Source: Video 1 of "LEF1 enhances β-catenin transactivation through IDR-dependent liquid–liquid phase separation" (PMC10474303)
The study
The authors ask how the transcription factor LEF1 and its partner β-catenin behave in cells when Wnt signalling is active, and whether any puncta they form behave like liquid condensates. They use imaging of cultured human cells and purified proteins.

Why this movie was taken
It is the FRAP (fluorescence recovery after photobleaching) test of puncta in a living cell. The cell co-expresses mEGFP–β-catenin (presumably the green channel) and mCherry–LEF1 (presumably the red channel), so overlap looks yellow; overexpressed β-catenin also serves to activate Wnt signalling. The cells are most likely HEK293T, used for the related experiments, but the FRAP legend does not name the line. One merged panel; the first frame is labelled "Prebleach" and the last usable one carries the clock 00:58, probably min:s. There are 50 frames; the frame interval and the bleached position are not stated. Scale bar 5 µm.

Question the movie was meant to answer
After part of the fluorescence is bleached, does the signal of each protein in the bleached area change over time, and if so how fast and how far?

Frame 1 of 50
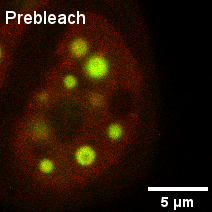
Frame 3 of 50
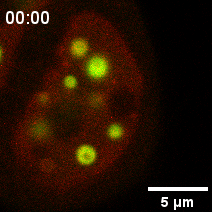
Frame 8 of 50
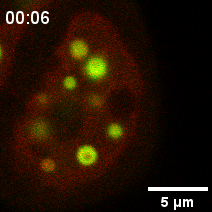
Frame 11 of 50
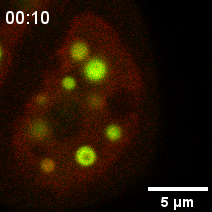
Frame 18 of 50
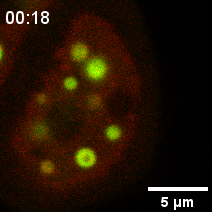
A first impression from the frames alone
One body keeps a dim, β-catenin-poor core inside a bright shell for the whole movie. Seen: this body has a bright shell around a dim centre before the bleach and in every later frame. The core loses more mEGFP–β-catenin than mCherry–LEF1, so it looks LEF1-leaning, and its contrast and centring vary (off-centre around frames 16–18, less contrasted near frame 38). The similarly large bright body at the far end shows no such core, although display saturation could hide one. Established: hollow or multiphase condensates occur in other systems, for example when RNA is in excess or a second phase is enclosed. Inference: the core could be enclosed nucleoplasm, a LEF1–DNA or RNA core that excludes β-catenin, or a separate phase. Because it was there before bleaching, the bleach did not cause it. A stable void inside a simple liquid would need explaining.

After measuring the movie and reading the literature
A nuclear protein droplet with a dim centre
In one cell, one of six measured LEF1–β-catenin droplets keeps a dim pocket inside it for a minute, and the pocket is short of both proteins about equally, which looks like a known kind of droplet vacuole rather than a LEF1-rich core.

What this movie cannot show comes first: there is one plane, one cell and no DNA or RNA label, so whether the shell is closed and what fills it are untested. One of six tracked bodies has the central core.

In this nucleus, mEGFP–β-catenin and mCherry–LEF1 gather into round bodies, one of which is bleached. Its large neighbour is dimmer at the centre than in its shell, in green in 50 of 50 frames (0.77 ± 0.03) and in red in 49 of 50. Both prebleach frames show it, and green contrast does not change over the minute. Smaller bodies in the same frames show no such central dip, and hardly any pixels here are clipped. A brighter, larger body lacks a central dip, which argues against quenching, though its softer edge suggests it may be out of focus.

The first reader's most distinctive claim does not survive. The centre looks redder because red background is higher. After local subtraction both proteins fall to the same fraction of the shell: LEF1 0.738 ± 0.015, β-catenin 0.742 ± 0.005, difference -0.004 ± 0.016. The pocket lacks both.

It sits about 0.1 µm off-centre and moves slowly, more than simulated noise; fluid motion or focus drift could do this. A pocket about 0.5–0.8 µm across, 40–100% depleted, fits better than a solid sphere, with blur assumed. The far-end body is lopsided in both channels, but so is another body in green, so I do not count it as a second pocket.

The best explanation is a vacuole (about 65%): dilute material trapped in a condensate. Its content and formation are inference. Purified LEF1 droplets in the paper show similar holes (Figs 2F, 3G, 4E), which the authors call vacuoles in the review file. Against it, purified droplets in Video 2 show none and other cell figures show no clear hollow puncta. A cup or toroid, or an enclosed RNA or chromatin body, remains possible.

The passages read do not mention the cellular ring, but enlarged Fig S1C shows it; bright display hides it in the recovery strips. Such pockets are known: PMC9908939 makes them in vitro and cites nucleoplasm-filled TDP-43 vacuoles in living cells. PMC11460698, on the same protein pair, mentions no hollow bodies in the passages searched. What is left as new is one example in a new protein pair, under overexpression.

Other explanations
1. An enclosed different body (chromatin, RNA or another nuclear body) excluding both proteins. FOR: fits equal depletion. AGAINST: no marker and nothing specific requires it. About 12%; not excluded.
2. Toroid, cup or cluster rather than a closed shell. FOR: one plane only; off-centre core. AGAINST: stable round outline, no visible gap in the mean image. About 17%; not excluded.
3. LEF1-leaning, β-catenin-poor core (first reader). AGAINST: paired net difference -0.004 ± 0.016 over 50 frames. Caveats: display gamma unknown, red noisy, channels not fully independent. About 3%.
4. Saturation, self-quenching or inner-filter dimming. AGAINST: about 0.2% clipped pixels, and a brighter, larger body has no central dip. Caveat: that body looks blurrier and may lie at another depth. About 2%.
5. Caused by the bleach. AGAINST: core present in frames 1–2. About 0%.
6. Codec or resampling artefact. AGAINST: smaller bodies in the same frames show no such central dip. About 1%.

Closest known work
Nearest opened: PMC9908939 (passages). Vacuole-like dilute-phase droplets trapped in condensates when composition changes faster than diffusion; it cites TDP-43-rich droplets with nucleoplasm-filled vacuoles in living cells (Schmidt & Rohatgi 2016, not opened), germ granules with hollow centres and poly-rA nuclear condensates with low-density space. Same architecture; different molecules.
PMC10474303 (source, opened): same proteins; vacuoles in purified LEF1 droplets discussed in the review file; not described in cells.
PMC11460698 (opened by passages; figures not viewed): mixed eGFP–β-catenin and mCherry–LEF1 puncta in HEK293T β-catenin-knockout cells. Same pair; no hollow bodies found in those passages.
PMC8468574 (not opened; abstract opening): hollow-shell 2N-tau droplets in a neuronal cell line. Different protein.
LEFT AS NEW: one LEF1–β-catenin body in one living cell with a pocket poor in both proteins. The searches were limited to open papers and title/abstract words.

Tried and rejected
LEF1-leaning core: rejected by the background-subtracted paired comparison (22/50 frames red > green). Clipping or quenching: made unlikely by pixel counts and by the brighter body, which may however be out of focus. Bleach-induced: rejected by 2 of 2 prebleach frames. The far-end body's dim side as a second pocket: not accepted, because the "right" body is equally lopsided. My earlier statement that this dim side is weaker in red was itself a background effect and is withdrawn. Core movement as pure pixel noise: rejected, but z-drift through a fixed plane could cause it. Red as a copy of green through video compression: pixel-noise correlation 0.15 in the body and 0.007 in nucleoplasm, small but not zero. Depletion depth and diameter: only loosely bounded; one fitted radius and PSF set does not stand out.

